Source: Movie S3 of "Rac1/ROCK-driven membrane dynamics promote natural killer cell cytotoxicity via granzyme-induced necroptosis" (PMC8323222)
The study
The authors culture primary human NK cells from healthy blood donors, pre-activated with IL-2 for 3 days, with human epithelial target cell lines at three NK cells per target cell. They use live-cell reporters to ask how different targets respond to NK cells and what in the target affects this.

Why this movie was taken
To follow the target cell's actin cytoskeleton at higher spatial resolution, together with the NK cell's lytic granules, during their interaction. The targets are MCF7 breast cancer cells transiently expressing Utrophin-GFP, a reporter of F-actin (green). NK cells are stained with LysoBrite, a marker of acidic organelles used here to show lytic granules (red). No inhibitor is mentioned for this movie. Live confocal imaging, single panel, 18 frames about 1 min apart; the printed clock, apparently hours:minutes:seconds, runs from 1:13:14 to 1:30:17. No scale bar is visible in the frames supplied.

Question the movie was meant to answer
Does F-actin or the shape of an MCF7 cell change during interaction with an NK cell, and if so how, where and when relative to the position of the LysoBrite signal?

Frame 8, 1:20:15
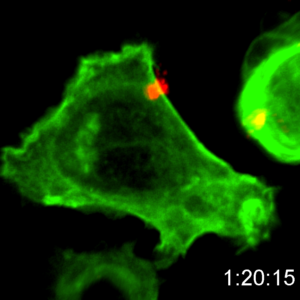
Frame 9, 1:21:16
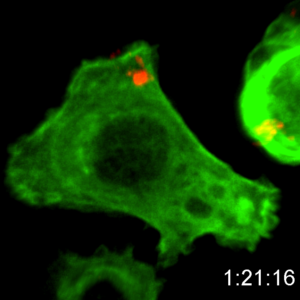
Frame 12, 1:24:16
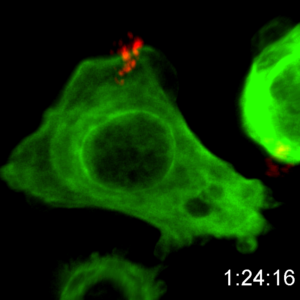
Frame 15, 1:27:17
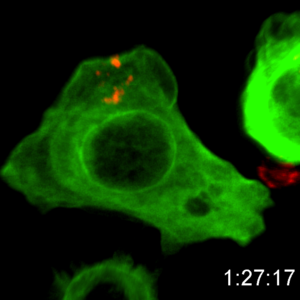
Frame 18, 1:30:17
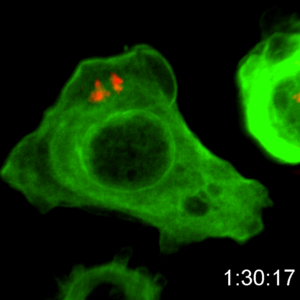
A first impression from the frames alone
Cell-wide loss of cortical F-actin and a persistent perinuclear F-actin ring soon after NK granules gather at one edge. Seen: granules overlap the edge in frame 7 and compact in frame 8. In frame 9 edge bundles and ruffles weaken, including far from the granules, and by frame 11 a thin continuous Utrophin-GFP ring encloses the nucleus and stays to frame 18. Known: calcium influx drives an INF2-dependent shift of actin from cortex to perinuclear membranes in MCF-7 and other cells, normally within about a minute and reversing within minutes (PMC5140269). Inference: the ring may be an early, target-side readout of perforin pores that shows before the cell loses its spread shape. Its slower assembly and lack of reversal are not explained by a single calcium pulse. It is one cell, and neither calcium nor perforin was reported.

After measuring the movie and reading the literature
Actin shifts toward nucleus after killer-cell contact
In one filmed breast cancer cell, about a minute after a killer cell's granules gathered at its edge, the actin signal dropped at the cell rim and rose around the nucleus, where a ring became visible and stayed for at least seven minutes; what causes this was not tested.

What could not be tested comes first: calcium, membrane leakage of this cell, perforin, INF2 and cell height were not recorded, and only one contacted MCF7 cell is filmed. Everything about cause is inference.

What is seen is sharply timed. NK granules touch the target's edge in frame 7 and compact in frame 8. One minute later the edge-to-interior Utrophin ratio falls from 1.10 to 0.93 and fine actin texture by a quarter. Edges far from the granules take part, though the left corner does not and the far lobe follows later. In the same minute a dark zone above the nucleus rises from 36 to 93. A thin rim then sharpens: contrast on the side with no earlier crescent goes from 5 in frame 9 to 10 in frame 10 and 15-17 from frame 14, and remains to the end. Ruffling freezes and a bleb appears at frame 12. The first reader's 'slow assembly' applies only to the rim; the perinuclear gain is a step. Part of the left rim was already there from frame 3.

Two neighbours show no step at that minute, which argues against a focus jump. But the uncontacted lower-left cell slowly loses edge contrast up to frame 12, so the slow sharpening of the ring may be partly drift or shape. Two automatic ring detectors did not discriminate. The signal gained around and in the nucleus equals only 40-50% of that lost from the periphery: partial redistribution plus net loss, not pure relocation.

The paper reports the loss as depolymerisation within two minutes, before propidium iodide entry. It does not mention the perinuclear gain in the passages read, although the ring's upper arc is visible in Fig. 4d. Its other MCF7 example, Fig. 4c, loses fibres without a clear ring. The supplement contains no actin experiment. The SMMC-7721 movie does not repeat the event (0 of 1).

The closest precedent is the calcium-mediated actin reset, known in MCF-7 and inducible by membrane perforation. With perforin-dependent calcium influx known in CTL targets, a reset that fails to reverse is the best explanation, at about 50%. Depolymerisation with free probe filling the cell centre is the main rival (30%); it explains the nuclear rise but not the narrow rim. What is left as new is small: a reset-like pattern in one NK-attacked cell, lasting at least seven to eight minutes, against one-to-four-minute mean plateaus in MCF-7. I found no such report in ten searches. The decisive experiment is calcium and Utrophin z-stacks with INF2-depleted targets.

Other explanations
1) Depolymerisation driven by granzyme/necroptosis (the authors' reading), with released Utrophin-GFP spreading into perinuclear cytoplasm and nucleus; about 30%. For: nuclear signal rises in the same frame; total and peripheral signal fall; granzyme inhibitors reduce necrotic death. Against: free probe alone would not make a narrow rim brighter than both sides; one minute is early for proteolysis (inference). The inhibitors were not tested on actin in the passages read. Compatible with CaAR.
2) Height or focus change revealing an existing rim; about 15%. For: single plane; neighbour's edge ratio falls and brightness rises slowly, partly while the ring sharpens; in S4 a nuclear outline appears as dorsal texture is lost. Against: neither neighbour steps at 8->9. A change in the target's own height is not excluded.
3) Ordinary calcium stimulus (mechanical, ATP) without pores; about 5%. CaAR is induced by both; bleb and non-recovery argue against.
4) Duplicate frames, bleaching, lateral drift in the main movie: rejected. S4 shows every image twice.

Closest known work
Nearest: PMC5140269 (passages opened). Same: cortex-to-ER/nuclear-rim shift in MCF-7, also after membrane perforation. Differs: transient; Lifeact; ionophore, ATP, AFM or laser. Keyword search gave no lymphocyte, pore-forming or cell-death passage outside its references. Left as new: its likeness during NK attack, and persistence, in one cell.
PMC8323222 (source, opened): same cell, depolymerisation and leakage; ring not mentioned.
PMC8410835 (passages opened): perforin-dependent calcium influx in CTL targets (median 30 s) and lamina damage; actin not described in passages seen.
PMC12868199 (passages opened): perinuclear actin rim with ionomycin in seconds; wound-edge rims persist until contact inhibition returns, so persistence has precedent.
PMC10585106, PMC6563383 (passages opened): reviews of target-side actin; keyword searches found no perinuclear or INF2 passage.
PMC11695261 (passages opened): ruptured pyroptotic macrophages lose cortical actin; no ring described.
PMC9616786 (title and opening only): INF2 and the perinuclear ring.

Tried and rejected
'Depolymerisation is really relocation', in my first draft, is withdrawn: central gain covers only 40-50% of peripheral loss. 'Neighbour drift is over when the ring grows' is also withdrawn: its brightness is flat after frame 8 but its edge ratio falls until frame 12. Two automatic ring detectors failed to discriminate. A global focus jump at 8->9 was tested with two neighbours and rejected. S4 as replicate: ratio 0.47-0.61 until the final contraction, texture loss at frames 35-37 and thick stress fibres, a different event and possibly partly focus. S1 has no actin marker.

